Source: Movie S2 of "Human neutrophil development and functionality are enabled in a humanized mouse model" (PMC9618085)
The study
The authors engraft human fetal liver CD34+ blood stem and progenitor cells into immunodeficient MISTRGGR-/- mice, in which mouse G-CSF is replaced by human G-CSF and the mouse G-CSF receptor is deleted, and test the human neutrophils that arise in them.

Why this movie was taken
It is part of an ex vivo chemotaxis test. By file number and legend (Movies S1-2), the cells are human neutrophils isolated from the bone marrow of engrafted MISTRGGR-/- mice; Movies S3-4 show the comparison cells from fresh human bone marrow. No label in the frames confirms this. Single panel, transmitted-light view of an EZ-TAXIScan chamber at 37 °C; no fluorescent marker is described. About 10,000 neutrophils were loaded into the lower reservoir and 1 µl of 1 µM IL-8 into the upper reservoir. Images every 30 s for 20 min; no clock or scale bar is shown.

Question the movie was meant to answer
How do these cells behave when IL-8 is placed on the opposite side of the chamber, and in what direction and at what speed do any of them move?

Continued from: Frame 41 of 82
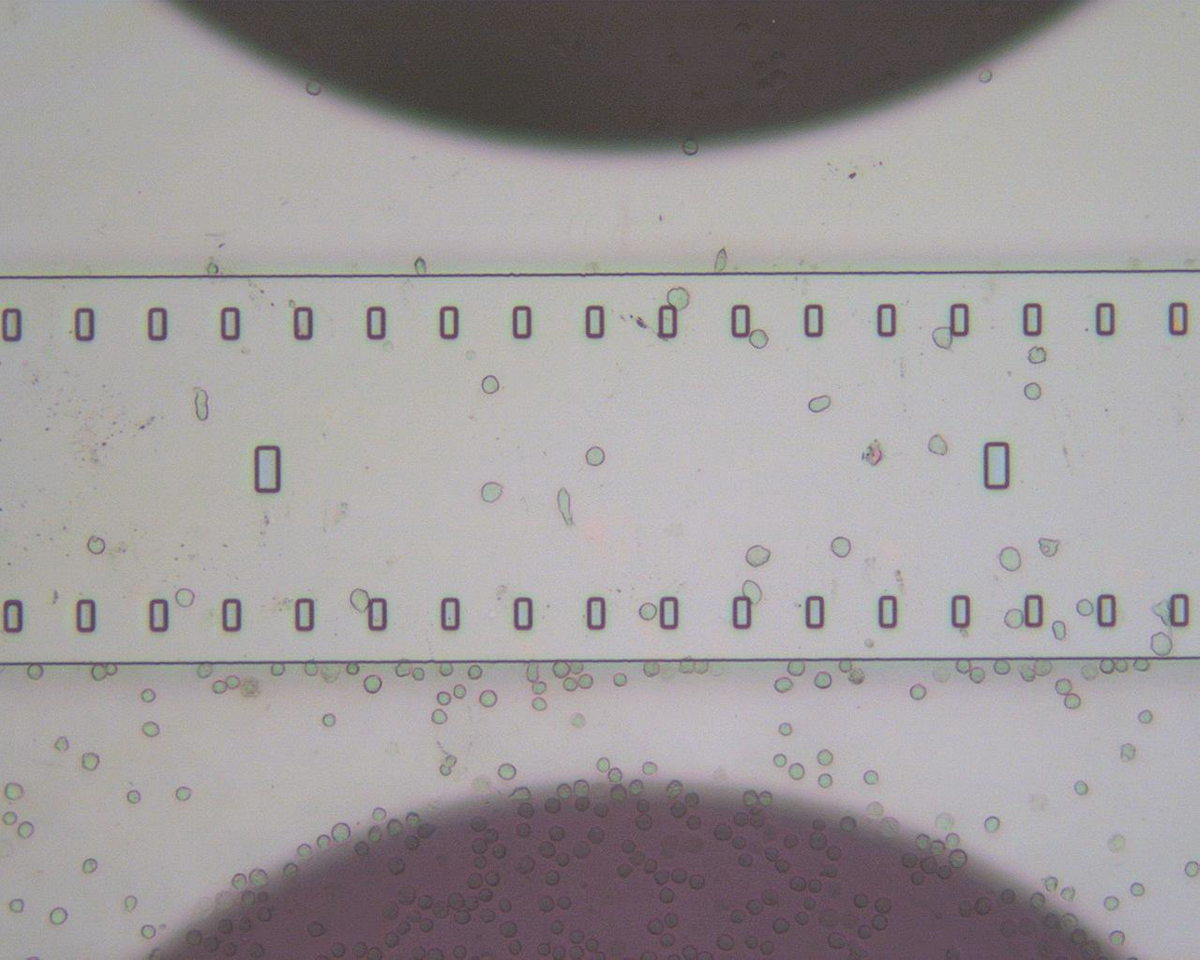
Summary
These cells, probably human marrow neutrophils, normally sense IL-8 through CXCR1/2; actin then pushes the front and myosin II retracts the rear (PMC9630475). None of these molecules is labelled here. At the start most cells were round in the loading reservoir, with about fifteen already on the terrace. Between about 0.5 and 6.5 min, about a dozen cells squeezed through the entrance and one slipped back out, while others crawled toward IL-8 in alternating phases of stretching and rear retraction. By 9 min the two leaders, both on the terrace from the start, were near the IL-8 side. The first pushed its front over the lip at 10.5 min and its body by about 12 min; the second followed at about 12.5 min. The third was the last cell to enter: it came in at 6 min and crossed the whole terrace by 13 min. Between about 10 and 14 min most remaining terrace cells rounded up, and from 16 to 20 min essentially one cell still advanced. Recording lasts 20 min (frames 1–41); the file then repeats the same images.

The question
The movie answers this partly. A responsive minority polarised and moved toward IL-8; most loaded cells never entered. Frames 7, 14 and 26 show the leaders climbing and crossing, and frame 41 shows three arrivals beyond the lip. Motile cells typically made 10–25 µm/min. The fastest averaged about 37 µm/min over the full terrace, with bursts to about 45 µm/min (frames 24–26); later movement was 3–12 µm/min. These speeds use the usual 260 µm terrace (PMC5374612), which makes reservoir cells about 10 µm wide, as expected. Repeated course corrections (frames 9–11 and 26–31) favour gradient sensing. However, cells started from one side, and none of the four movies is an IL-8-free control, so chemotaxis is likely, not proven. By 20 min roughly ten cells lie at or beyond the lip in the sister Movie S1 and roughly 25–30 in each fresh-marrow movie (S3–4). Cell numbers and starting positions differ, so this does not by itself show weaker migration here.

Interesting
First, most terrace cells lost polarity late. The median length-to-width ratio of measurable cells fell from about 1.6 in the first 10 min to about 1.2 after 14 min. Receptor internalisation, a fading gradient or limited endurance could explain this; in other work IL-8 internalises CXCR1/2 on human neutrophils from 10 nM (PMC6321254), and 1 µM was loaded here. I am confident of the change, not the cause; the third cell's run argues against complete gradient loss at 12 min. A fluorescent tracer, fresh IL-8 and surface CXCR2 measurements would help.

Second, neighbouring cells responded very differently. The last entrant got through the lip in under a minute and outran every earlier cell, whereas another straddled the lip for over 2 min and fell back. The responders may be a more mature, CXCR2-high subset. The heterogeneity is clear, but the maturity link is a guess. Sorting by CD16, CD10 and CXCR2 before the assay, with viability staining, would test it.

Third, migrants that strayed or turned broadside, sometimes at pillars, often realigned toward IL-8, whereas others reshaped without travelling. Sensing, front-building and traction may therefore fail separately. I am moderately sure of the recovery from a few cells. Imaging F-actin and myosin II while switching the gradient direction, and varying surface adhesion, could separate these steps.

